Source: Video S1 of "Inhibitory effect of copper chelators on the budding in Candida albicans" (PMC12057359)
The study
Candida albicans is a dimorphic fungus that can grow as single budding yeast cells or as filamentous hyphae. The authors screened microbial culture broths for small molecules that affect this dimorphism, and used time-lapse microscopy to examine how one of them, SF2768, affects growth and cell shape.

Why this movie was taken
It is the vehicle control for the SF2768 movies. C. albicans (strain JCM1542) was seeded in MOPS-RPMI medium with DMSO only, with no active compound. It is a single panel of transmitted-light images in grey, with no fluorescent marker; the methods describe a Keyence BZ-X810 microscope with a time-lapse module, and a 20x objective for bright-field endpoint images. Images were taken every 15 min from 6 to 24 h after starting culture; the printed clock is hh:mm (06:00 to 24:00). Playback is 8 frames per second. No scale bar is visible and the pixel size is not stated.

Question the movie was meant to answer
How do C. albicans cells grow, and what forms do they take over time, in this medium without the test compound?

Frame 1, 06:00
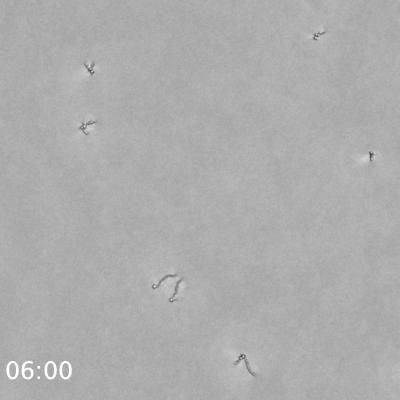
Candida albicans switches between budding yeast and hyphae by changing how long, and where, it directs wall and membrane growth. A yeast cell builds a round bud that separates, whereas a hyphal cell keeps secretory vesicles flowing along actin to one tip and extends a tube whose compartments stay joined after septation. Other work shows that RPMI, especially at body temperature, favours hyphae, largely through Ras1–cAMP–PKA signalling and the regulator Efg1, which turn on hyphal genes. This DMSO control asks which forms the fungus takes when no compound interferes, the baseline for judging SF2768.

By 6 h, the cells have already left the purely yeast state. Two neighbouring cells each carry one long, slender filament from a small round body, probably the mother yeast, so growth has been concentrated at one pole. Another has sent out two filaments of unequal length, suggesting that a second growth site started later or extended more slowly. The remaining small groups are more compact, with short projections; they could be younger germ tubes, attached buds or filaments rising out of focus. Without visible septa, true hyphae cannot be firmly separated from pseudohyphae. The sparse cells leave ample open space for growth.

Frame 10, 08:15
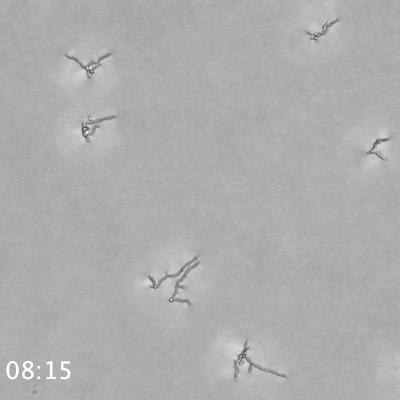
The fungus is committing further to filamentous growth, and now adds new growth sites as well as lengthening old ones. In the neighbouring pair, the first filaments roughly double in length while their older curved stretches keep their shape, as expected if new wall is laid down mainly at the tip. Both round mother cells also send out a second filament, away from the first, so polarity can be set up again at the original cell. Short side projections then appear behind the tips; these are probably branches or lateral buds from compartments re-entering the cell cycle, which in other work often form near septa.

The compact groups have elongated too, which favours the earlier germ-tube reading over simple budding. The rightmost cell turns abruptly between 07:45 and 08:15, too fast for growth, so it probably pivots on a loose attachment. The lowest cell behaves differently: from 07:30 its long filament bends in steps where a branch is emerging, and the distal part swings by about 30° while the mother end stays put. A hypha can thus be displaced without its colony moving. No released yeast cells are evident.

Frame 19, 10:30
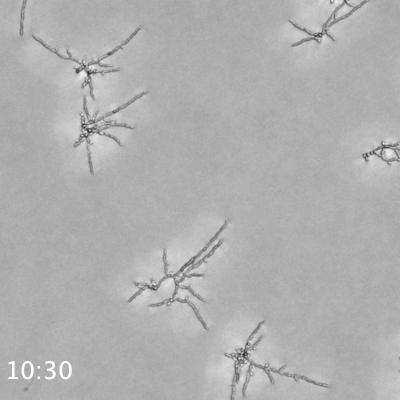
Each colony is moving from a few long filaments to a branching mycelium, so growth now rises mainly because there are more tips. The leading filaments, in different colonies, extend by broadly similar amounts, suggesting that each tip runs near a steady rate, probably set by vesicle delivery and wall synthesis. Meanwhile, several side projections on the neighbouring pair lengthen into slender branches well behind the leading tips, favouring branching over lateral budding at those sites. Their mother cells also send out further filaments, and the compact groups become radiating tufts, clearly filamentous.

Small rounded bodies crowd the colony centres and dot the older filaments. They could be new branch initials or lateral yeast buds; none visibly detaches. At the right edge, the cell swings abruptly between 09:30 and 09:45, again probably pivoting, and its filaments then appear to enclose a loop; crossing alone does not show fusion.

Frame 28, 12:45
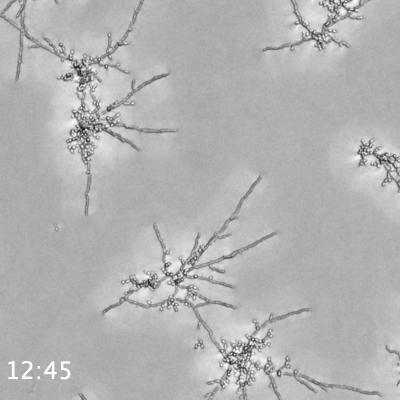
The mycelium now divides its growth between two programs: tips keep extending as hyphae while older compartments bud as yeast. Rounded cells multiply around the colony centres, especially from about 11:30, then spread outward along the filaments, leaving the distal stretches mostly bare. This settles the earlier ambiguity: most of these central bodies are lateral yeast buds, although some side projections still lengthen into branches.

The same medium supports both forms, so the switch is probably local. In other work, compartments behind the tip rest in G1 until lateral yeast emerge, and Pes1 is required for that emergence (PMC8139900). Falling nutrients or secreted farnesol could also release older compartments from the hyphal program. The central leading tip still advances by about five cell widths an hour, so growth has not simply stalled.

A loose clump, apparently a mycelial fragment bearing rounded cells, drifts through between 11:00 and 12:15. It touches a hyphal tip at 12:00 without staying. A small yeast-like group is separate beside the lowest colony by 12:00, but whether it was shed or drifted in is unclear. Filaments now bridge neighbouring colonies, without evidence of fusion.

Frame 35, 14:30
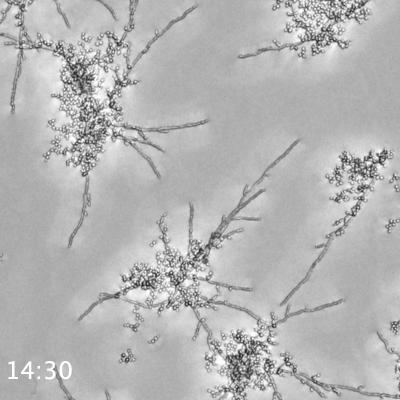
The colonies have shifted most new cell production to yeast, while the hyphal tips keep advancing. Lateral buds multiply until clusters merge, both around the two central mother cells and between the two upper-left colonies, which now share one yeast-covered core. Expansion on this scale probably means that the new yeast are budding themselves, rather than every cell arising directly from a hypha.

The right-hand colony, after swinging abruptly into view between 13:15 and 13:45, shows an age gradient along one filament: crowded yeast at its base, sparse buds midway and a bare tip. This supports local control by compartment age or surroundings, since a uniform medium signal alone would not produce it.

Release now looks likely. Small groups lie apart from that colony's hyphae by 13:15 and stay nearly in place while a hypha swings past them, until the colony covers the spot at 13:45. More lie loose below the central colony, where they drift gradually away. Such cells could seed new sites. Two long filaments also swing sideways between about 13:00 and 13:30, perhaps pushed by crowding or fluid movement, so their new alignment is not directed growth.

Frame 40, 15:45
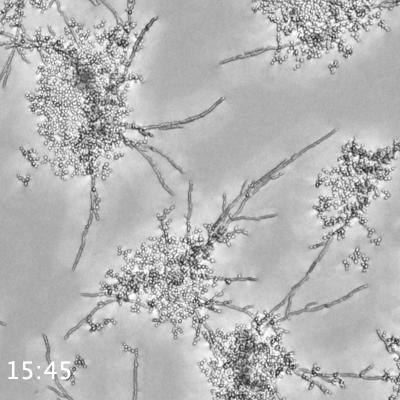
The yeast now form a self-multiplying population, no longer just lateral products of the hyphae. They fill the gaps between filaments, and the upper-left colony spreads broadly away from its hyphal core. Pressure from new buds probably pushes older yeast outward across the surface, while the darker core suggests cells piling up over the hyphae. Loose groups, including a pair below the central colony, also gain cells with no hypha attached, supporting the earlier inference that yeast bud themselves.

Release is clearer too: small clusters at the upper-left colony's margin lose contact with it between about 14:45 and 15:00, then drift further off. The right-hand loose group drifts toward its neighbouring filament, so not every isolated cluster was shed where it lies.

Leading tips still extend, and one from the right-hand colony reaches the lowest colony, without evidence of fusion. Two central filaments become bundled between 15:30 and 15:45, and an upper-left filament swings upright by 15:15. Both shifts are too abrupt for growth and probably reflect crowding or fluid movement.

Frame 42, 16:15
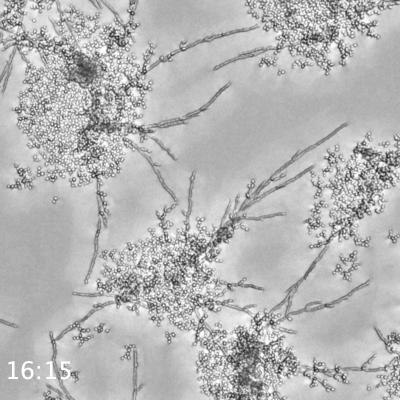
The colonies are growing by two modes at different scales: yeast multiply throughout the mats, while each hypha adds length only at its tip. The upper-left mat widens on most sides in half an hour as a crowded, mostly single layer. Its dark patch enlarges too, probably because cells enclosed by neighbours are forced upward, or because they cling to the hyphal core. Leading central tips still advance modestly.

The two central filaments bundled at 15:45 have separated again by 16:15, so that contact was reversible rather than firm adhesion or fusion. The upright upper-left filament swings down and now reaches toward the upper-right colony; its sudden apparent lengthening is too great for growth, so much of it was probably tilted out of focus before.

A small cluster detaches from the central colony's lower edge by 16:00, another release. Near the upper-left mat, two loose groups come together, so their larger size is not budding alone.

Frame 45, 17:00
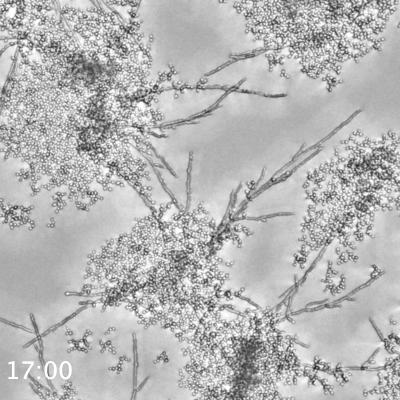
The yeast mats are now large enough to meet and reshape what surrounds them. The central and lowest colonies join into one nearly continuous sheet, and the upper-left mat spreads outward while its lower margin frays into short chains. The sheet stays mostly one layer thick, so new buds probably still relieve crowding by displacing older cells sideways.

The hypha beneath the upper-left mat swings steadily over 45 min toward the central colony, whose yeast meet it. Its stepwise turn, beside the enlarging mat, favours pushing by growth over a single flow pulse. A neighbouring hypha instead swings down sharply by 16:30 and then crosses another, so fluid or released tension remains possible there.

The central leading tip still advances, but yeast fronts now dominate the change in cover. A drifting yeast group reaches a distal tip of the lowest colony at 17:00, so those yeast did not bud there; lasting attachment is unproven.

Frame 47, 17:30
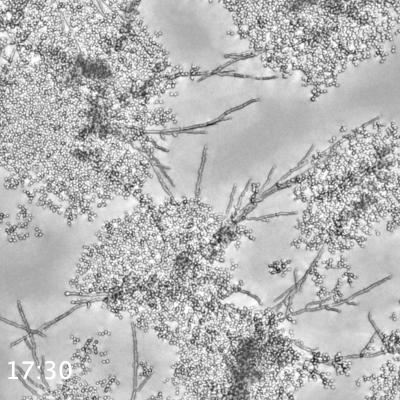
The yeast fronts are joining separate colonies into a continuous mat and beginning to bury the hyphae that once led growth. The upper-left and central colonies meet by 17:30 as yeast fill around the hypha that had already bridged them. The right-hand mat also reaches the central leading bundle and crowds around its distal half. That bundle turns toward the mat and its filaments splay apart, so drift and crowding may contribute along with budding.

Release continues: a compact cluster leaves the right-hand colony's lower margin by 17:15 and drifts further away by 17:30. The yeast at the lowest colony's hyphal tip have moved off by 17:15, so that contact was transient. Adhesins such as Als3 can bind cells to hyphae in other work, but touching alone evidently does not secure them here.

One upper-left hypha swings up against an upper-right filament by 17:15, and another turns downward by 17:30; both moves are too fast for tip growth and were probably passive.

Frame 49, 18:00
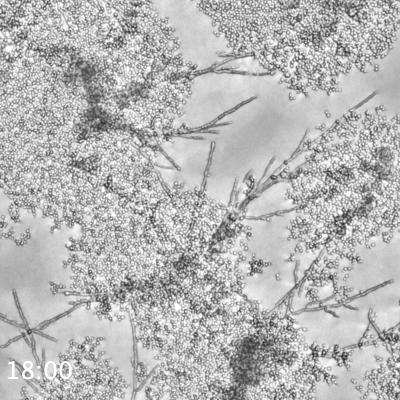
The yeast sheet is closing the seams between colonies, and burial now outpaces hyphal extension, although hyphae still grow. The seam between the upper-left and central colonies fills by 17:45 and is hard to trace by 18:00, while yeast also cover the opening and short hypha between the central and lowest colonies. The central leading tip still gains about five cell widths an hour relative to a branch point behind it, and tips crossing at lower left lengthen too. The lowest colony's long lower-right hypha is different: its tip gains nothing in this half hour. Tip arrest therefore belongs to single hyphae, not to the whole mycelium.

In the upper-left mat, dark, blurred patches join into a branched band that runs into the emerging hyphae. This supports cells piling up along the buried hyphal core, with yeast probably forced upward there while the surrounding sheet still spreads sideways.

The lower-left yeast group suddenly becomes a dense mat between 17:45 and 18:00, too fast for budding alone; much of it probably shifted in from outside the view. The loose cluster released from the right-hand colony drifts toward the central one, so colonies may exchange yeast.

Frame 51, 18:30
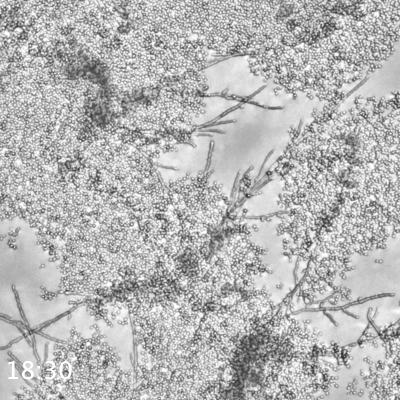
The yeast fronts now link the main colonies into one network, leaving pockets of open medium enclosed by cells. The upper-left and upper-right mats close most of the gap between them, finishing between 18:15 and 18:30. The final closure is quick, so sideways displacement of whole cell sheets probably adds to budding. The right-hand mat reaches the upper-right one along the long hypha by 18:15, and that join broadens by 18:30. The lower-left mat also meets the lowest colony.

The loose cluster from the right-hand colony meets the central margin at 18:15 and cannot be distinguished there by 18:30, strengthening the case for exchange of yeast between colonies.

As the upper gap closes, the upper-left hypha that lay against the upper-right colony's filament swings down across its neighbour, while the filament stays behind. The two were only crossed and part without sign of fusion. Shifting mats probably levered the hypha away. At lower left, one tip lengthens until it meets the yeast and another creeps forward, so extension continues in open medium, while the lower-right tip still gains nothing. The radiating hyphae at lower left stay almost free of yeast, so budding remains patchy even in shared medium.

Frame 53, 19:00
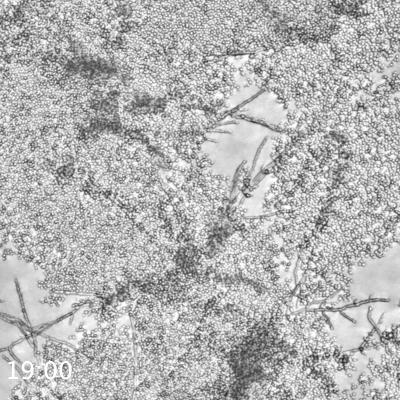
The yeast are closing the last medium pockets, and their crowded sheet is now deforming the older mycelium as it spreads. By 18:45 the inlet between the upper-left and central mats has narrowed, and by 19:00 yeast have filled it, along with most of the central-to-right channel. The upper-right corner and the gap above the lower-left mat also fill almost completely, and yeast now reach some of the previously bare hyphae at lower left.

In the upper-left mat, the dark branched band breaks into patches while one limb tilts downward. Its pile is therefore not fixed in place; sideways pressure from budding probably shears or bends the hyphal core. The falling upper-left hypha shifts further the same way until its tip meets the right-hand mat, consistent with mat-driven levering.

Its exposed length shrinks because yeast bury the base, not because the hypha shortens. The lower-right tip again gains nothing beyond its nearest side bud, whereas an upright hypha at lower left still lengthens slightly. Extension is thus arrested at some tips while others keep growing beside the spreading yeast.

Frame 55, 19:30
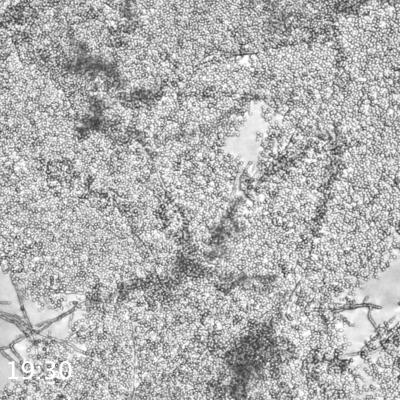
The yeast population keeps proliferating as open surface runs out, with mats converging on the last pockets from several sides. By 19:30 the central pocket has shrunk to well under half its 19:00 area, its small lower compartment has closed, and yeast cover most of the hyphae that crossed it. The upper-right gap fills by 19:15, and fronts advance into both lower openings. Budding behind each margin probably drives this by pushing whole sheets inward; nothing visible suggests the cells stop where the mats meet.

The displaced upper-left hypha now reverses its earlier fall: it shifts upward by 19:15, and by 19:30 a dark, nearly horizontal line above the pocket is probably that hypha, now buried. This refines the levering idea, because its direction seems to follow whichever mat pushes harder. The lower-right tip moves slightly back with its whole hypha, keeping the same distance from its side buds, so it still appears arrested. By 19:30 that hypha rests against the tip of a separate one rising from the lower-right margin; the T shape they make is a contact, not a branch. Several lower-left hyphae remain bare even as yeast close in.

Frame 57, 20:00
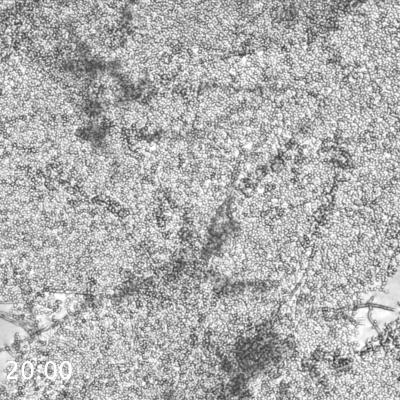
The yeast close the central pocket and nearly finish covering the surface, so further budding must increasingly pack cells more tightly or pile them upward. The pocket is already less than half its 19:30 area at 19:45 and filled by 20:00, with no new hyphae growing across it. At lower left, yeast bury much of the previously bare radiating mycelium, including its upright filament. Those hyphae need not have resumed lateral budding, since neighbouring yeast could have been pushed over them.

The piled cells in the upper-left mat remain mobile. One dark patch shifts downward while others reconnect, suggesting that growth stress is still rearranging the mat.

The exposed lower-right hypha suddenly reaches about two cell widths farther past its side bud, between 19:45 and 20:00. That is faster than tips usually extend in this movie, so tilting into view is at least as likely as renewed growth, although open medium ahead of the tip might permit it. The hypha touching it from below stays in place.

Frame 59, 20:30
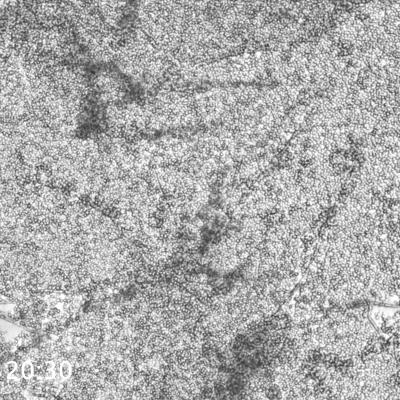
The yeast sheet keeps expanding from within, even though almost no open surface is left. Dark piles right of centre shift outward by 20:30, while the central pile and the short chain left of it move the opposite way. This divergence, centred near the recently closed pocket, is hard to explain by one-way drift and favours budding throughout the mat, with older cells pushed toward the remaining free edges. There, yeast have reduced the lower-right opening to a small wedge and narrowed the lower-left one to slivers, covering more of its hyphae.

Dark lines along two buried upper-left hyphae become longer and clearer, probably because yeast are piling along them, although focus could contribute.

The exposed lower-right hypha reaches the field edge by 20:15 while its point of contact with the neighbouring hypha hardly moves. This modestly supports renewed tip extension, but tilting is not excluded and further growth cannot be followed. The neighbouring hypha straightens by 20:30, probably as advancing yeast press on it.

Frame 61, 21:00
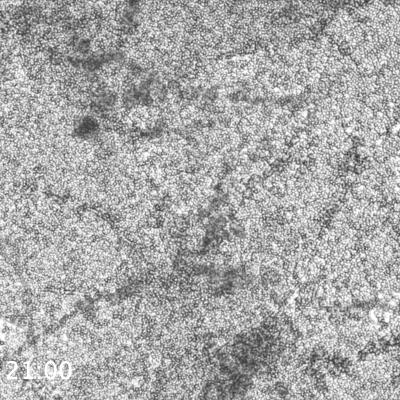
The yeast reach near confluence, so new buds now have almost no free surface to occupy in view. They reduce the lower-right opening to a few small gaps and all but close the lower-left one by 21:00. The lower-right hypha and the one touching it disappear among the yeast, so tip extension there can no longer be judged. At lower left, a longer dark line now runs where bare hyphae lay, probably yeast piled along that buried mycelium.

The upper-left pile keeps being rearranged rather than thickening steadily. Its branched band is still largely connected at 20:45, then splits by 21:00 into patches, with a compact one at the lower end. The upper buried hypha shifts downward and to the right and becomes patchy, while the lower one fades distally. The clearer lines at 20:30 were therefore not the start of lasting build-up there. Growth pressure probably pulls the piles apart or tilts the hyphae, although focus could add to the fading.

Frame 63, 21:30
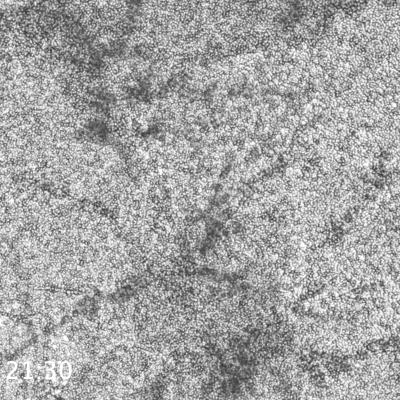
The yeast mat is essentially confluent, yet it still expands, so budding has not stopped with the loss of open surface. Yeast fill the last lower-right gaps by 21:15 and most of the lower-left opening by 21:30. The dark chain at the right keeps shifting outward across both intervals, its upper end farther than its lower end, while the central pile hardly moves. This uneven stretch is better explained by new cells pushing within the mat than by whole-field drift. The displaced yeast probably move beyond the view, where space may remain.

Crowding does not simply thicken every pile. The upper-left patches rejoin into a diagonal band leading to the compact pile, which moves slightly inward, whereas the lower pile becomes more diffuse. The upper buried hypha is briefly traceable at 21:15, then fades, so focus or tilting probably contributes. A short dark line appears near the base of the old lower-right hypha, but it could be yeast piling along buried mycelium rather than renewed filament growth.

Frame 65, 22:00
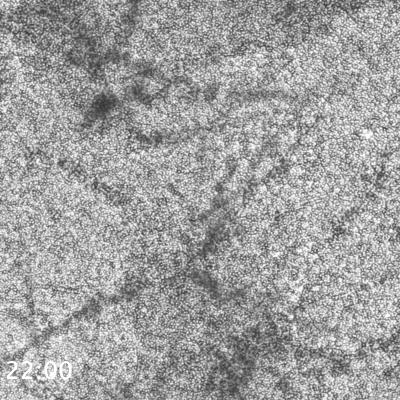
The confluent mat is still under growth stress, but the movement shifts from spreading at the right to rearrangement at the left. The right-hand chain, which had been moving outward, almost stops, while the left chain moves upward and inward in both intervals and the compact upper-left pile rises sharply after 21:45. A nearby smaller pile shifts slightly down, so this is local deformation, not whole-field drift. With the lower-left opening now filled, yeast budding there may be pushing tissue back toward the older colony; growth beyond the view could contribute.

The rising pile separates from its band and darkens, perhaps because cells are being squeezed into a taller heap, though focus could deepen it. The whole field also passes about 3% less light than at 21:30, as expected if yeast keep stacking, although lamp drift is not excluded. The two buried upper-left hyphae become traceable again, as do an upright line and a more continuous diagonal line at lower left. These probably mark old mycelium tilting or gathering yeast, rather than new hyphae. The short line at the base of the old lower-right hypha fades, giving no support for renewed filament growth there.

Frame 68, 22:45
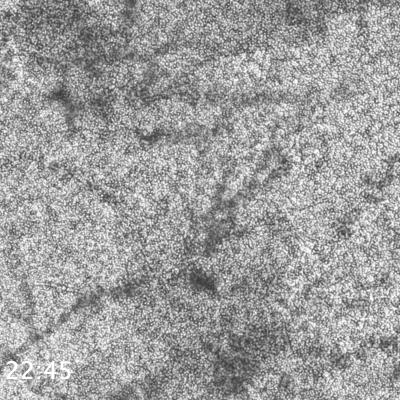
The yeast mat's growth stress has changed direction again, and it is now pulling apart the heap it had gathered. The compact upper-left pile, which had been rising, travels outward to the left, quickly until 22:30 and then slowly, while it thins from a round knot into a bent, paler streak and leaves a faint remnant behind. The inward squeeze inferred at 22:00 was therefore short-lived, and the heap was not a stable, thickening structure. The left chain shifts slightly outward and fades, whereas the right-hand and central regions hardly move, so the deformation remains local. Yeast budding behind the pile probably pushed it toward space beyond the view, although released tension in the old mycelium could also have moved it.

Elsewhere, the fine pattern of cells begins to change less from frame to frame, a first sign that the yeast are jamming or dividing more slowly. The pile at the centre's lower edge becomes darker and more compact without moving, probably as cells gather there or settle into focus. A thin line appears near the lower colony at 22:30, then largely fades; it is more likely a buried filament than a new hypha.

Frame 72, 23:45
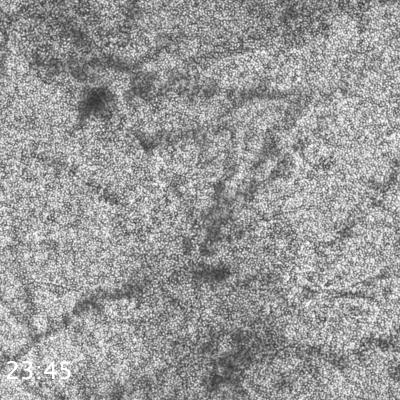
The yeast mat is settling toward a standstill at the scale of single cells, even though its main heap still moves and gathers. The fine cell pattern now persists much better from one frame to the next than at 22:45, nearly everywhere in view, so yeast are probably jammed, dividing more slowly, or both.

By 23:00 the bent upper-left streak has moved downward and rounded into a compact knot. It pauses until 23:15, then travels inward while broadening and darkening by 23:45. The pulling apart described at 22:45 was therefore temporary. This growth in 45 min is probably more cells being swept together and piled than budding in the heap alone, though tilting or focus could add to the darkening. The right-hand chain moves little, so the remaining stress is local.

The pile at the centre's lower edge turns horizontal by 23:00 and then holds. Buried mycelium also resurfaces in outline: the upper of the two buried upper-left hyphae sharpens, then partly fades, while a thin forked filament becomes clear along the old lower-right hypha. Its position favours that original branched hypha, tilted or shifted into focus, over new growth. The old hyphae thus probably persist as a framework beneath the yeast.

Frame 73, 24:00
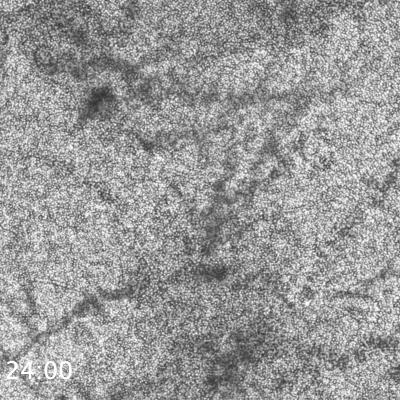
The yeast mat ends the movie confluent and nearly still. Its fine cell pattern persists between these two frames better than in any earlier interval of the confluent stage. The upper-left heap almost stops its inward travel and loses density on its lower inner side, leaving a slanted streak. Its gathering at 23:45 was therefore not steady thickening. The upper buried hypha and the filament along the old lower-right hypha fade, while the diagonal mycelium at lower left becomes narrower and sharper. Such mixed changes suggest local tilting or shifts in focus, with no sign of new hyphae. Budding has probably slowed as nutrients run down, although tight packing could also hold the cells in place, and single cells cannot be counted at this density.

Without SF2768, then, the fungus first builds branching hyphae, then buds yeast from their older parts, and these yeast multiply until they bury the mycelium. The control is thus a sequence of forms, so a compound could act on hyphal growth, lateral budding or both; a confluent endpoint image alone would hide the hyphal phase.

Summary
Candida albicans changes form by redirecting growth. A hypha adds wall at one tip and its compartments stay joined, while a yeast cell rounds off buds that can separate. By 06:00 most cells already carry filaments. Through 10:30 these lengthen, mother cells send out further filaments, and branches form behind the tips. From about 11:30 rounded cells multiply on the older, central parts of the mycelium, while distal stretches stay mostly bare and tips keep advancing. By 14:30–15:45 the yeast bud among themselves, small clusters come loose, and mats spread around each hyphal core. Mats meet from about 17:00, join into a network by 18:30 and close the central pocket by 20:00. Several tips keep extending beside the spreading yeast until they are covered. The field is near confluence at 21:00. Afterwards darker piles shift, gather and thin, and the field dims as cells probably stack. From about 22:00 to 24:00 the fine cell pattern becomes steadily more persistent, so the mat is settling. Buried filaments remain traceable, suggesting that the mycelium persists beneath the yeast.

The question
In DMSO alone, the fungus grows first as branching hyphae, then as a mixture of hyphae and lateral yeast, and finally as a dense yeast mat over the older mycelium. The movie answers this clearly for the sequence of forms: filaments at 06:00, yeast mats with bare hyphal tips at 15:45, mats burying hyphae at 18:30, and confluence at 21:00–24:00. In the paper's SF2768 movie, hyphae still extend at 24:00 with almost no yeast, so the clearest difference from this control is the lateral budding. This movie answers only partly how fast each form grows. The first 6 h are missing, there is no scale, septa are not resolved, so pseudohyphae cannot be excluded, and single cells cannot be counted late. One field without a no-DMSO comparison also cannot show how typical this is or whether DMSO matters.

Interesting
1. Yeast arise on older compartments while tips of the same mycelium stay hyphal (12:45–15:45). Compartment age, with release from G1 arrest and Pes1 activity as in other work (PMC8139900), or local signals may set the form. The pattern is clear, its cause is not. Reporters for HWP1 and the lateral-budding gene PES1, with medium exchange or added farnesol, could separate these causes.

2. Hyphal tips do not stop together as yeast cover expands. The central leading tip keeps gaining about five cell widths an hour until 18:00, and lower-left tips lengthen until about 19:00, yet one lower-right tip gains nothing from about 17:15 to 19:45 and then reaches farther. Local depletion, inhibitors or damage to one hypha could explain the arrest. Confidence is moderate for the difference, low for cause, because hyphae bend and tilt. Tracking tips in z-stacks, with fresh or conditioned medium perfused, would test this.

3. Piles in the confluent mat move locally and reverse direction (20:30–23:45), while the cell-scale pattern becomes more persistent after about 22:00. Budding pressure may deform yeast and hyphal core until growth slows or the cells jam. Confidence is moderate for the movement and the settling, low for cause, since focus, fluid or tilting may contribute. Confocal imaging of labelled yeast and hyphae, with budding arrested after confluence, could distinguish them.

